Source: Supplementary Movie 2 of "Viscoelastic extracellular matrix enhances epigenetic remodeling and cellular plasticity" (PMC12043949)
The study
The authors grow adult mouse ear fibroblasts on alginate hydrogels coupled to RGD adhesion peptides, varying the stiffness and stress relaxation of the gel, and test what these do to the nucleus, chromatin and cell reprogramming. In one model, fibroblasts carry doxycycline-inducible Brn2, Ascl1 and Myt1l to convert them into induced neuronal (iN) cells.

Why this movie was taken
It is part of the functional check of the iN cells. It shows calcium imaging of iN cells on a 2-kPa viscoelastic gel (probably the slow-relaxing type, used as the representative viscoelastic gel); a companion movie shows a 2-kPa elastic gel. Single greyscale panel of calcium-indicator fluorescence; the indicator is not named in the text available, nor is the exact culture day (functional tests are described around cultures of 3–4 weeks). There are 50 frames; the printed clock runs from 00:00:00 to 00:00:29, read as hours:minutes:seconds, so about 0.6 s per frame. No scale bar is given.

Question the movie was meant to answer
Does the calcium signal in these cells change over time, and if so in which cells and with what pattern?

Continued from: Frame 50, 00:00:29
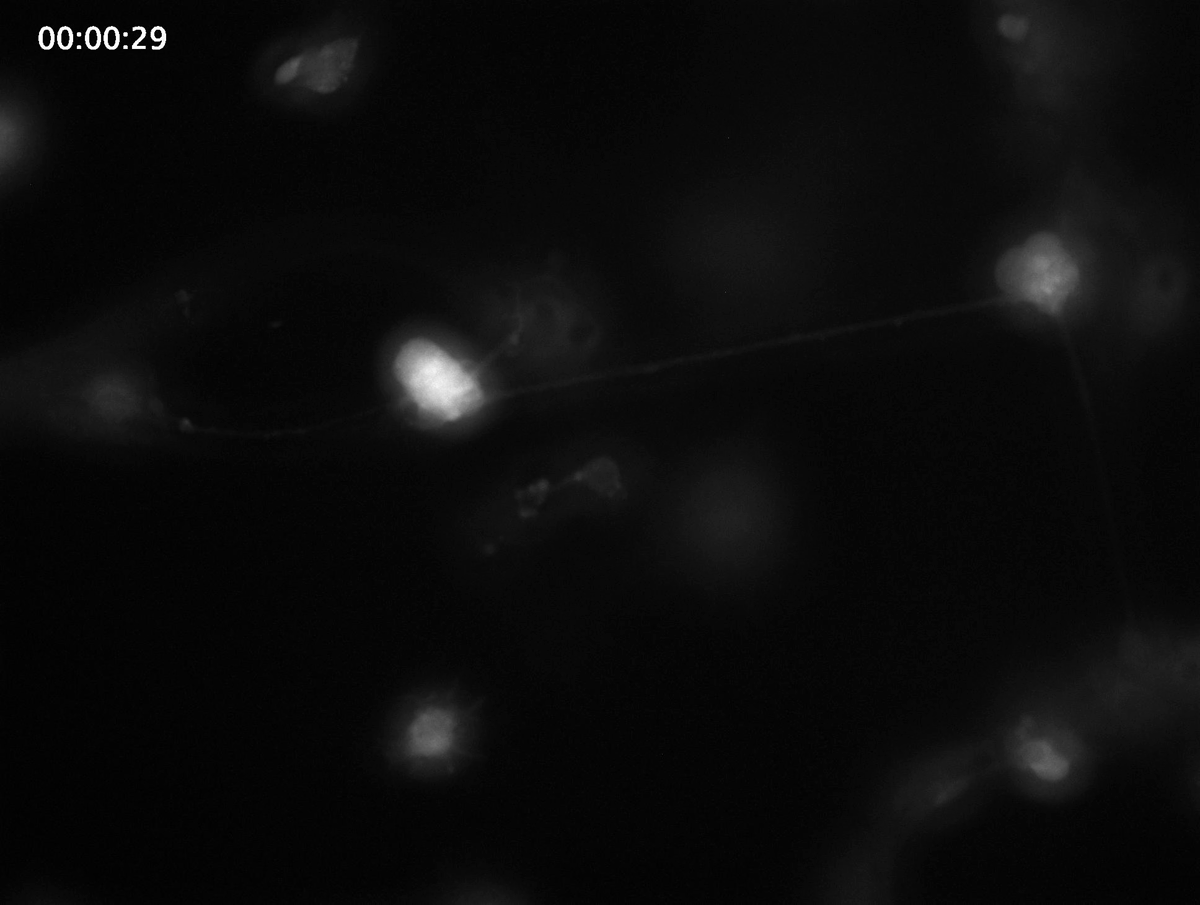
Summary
Ascl1, Brn2 and Myt1l push adult fibroblasts toward a neuronal fate. If the converted cells become excitable, firing opens voltage-gated calcium channels, and pumps and exchangers then clear the calcium over a second or two. The indicator follows that balance but at 0.6 s per frame cannot resolve single spikes.

At 0 s several cells already had neuron-like form: a bright compact soma, a lobed body that is probably a small cluster, a long straight neurite between them, and finer processes. The bright soma was already falling, as if after an event just before recording. It then rose abruptly at about 4, 10, 18, 22 and 28.5 s, by 12–19% in its rounded end, and decayed each time with a time constant of about 1.2–1.7 s, except for the last rise, which the recording cuts off. One lobe of the lobed body rose once, at about 8 s, by about 16%, together with its descending neurite, and decayed over about 2 s. The round, beaded and faint flat cells showed only a smooth fade, about 20% in the round cell over the whole recording, which is probably bleaching.

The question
Yes: the calcium signal changes over time, in two of the cell bodies. The bright soma gives five brief, irregular transients, 3.6 to 8.3 s apart, and one cell in the lobed cluster gives a single transient. Fast onset and second-scale decay are what spontaneous spikes or bursts would give, and they are much briefer than store-driven oscillations reported in striatal neurons, with a median of 18 s (PMC3893197). Without tetrodotoxin or a recording electrode, action potentials are still inferred. The two bodies do not rise together and neither reliably follows the other, so coordination is not shown. The other cells may be unconverted, immature, unhealthy or simply silent for these 29 s. The transients are small against a bright resting signal and partly hidden by saturation at the start, so they are easy to miss by eye. Cells in the companion movie on the elastic gel also give brief transients, so such activity is not unique to the viscoelastic gel; two short movies cannot compare rates.

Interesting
Only part of each active body responds strongly: the rounded end of the bright soma and one lobe of the lobed body. Two or more cells may be pressed together with one firing, or a single soma may respond unevenly. I am confident of the difference but not its cause; a membrane stain with nuclear counts, or patching each lobe, would decide.

The descending neurite brightens with the firing lobe along its visible length, so it probably belongs to that cell. The long neurite brightens by only about 3% with the bright soma, and only when events are averaged, so I am less sure whose it is. Filling one cell with dye and imaging at 100 frames per second or more would show ownership and direction, and stimulating the bright soma while recording the lobed body would test for a synapse.

The cell near the bright soma consists of beads strung along a thin process. This could be degeneration, perhaps of a cell failing conversion, and I am moderately sure it is unhealthy. Annexin V, cleaved caspase-3 and Tuj1 staining, with longer imaging, would show whether it is dying and whether it had become neuronal.

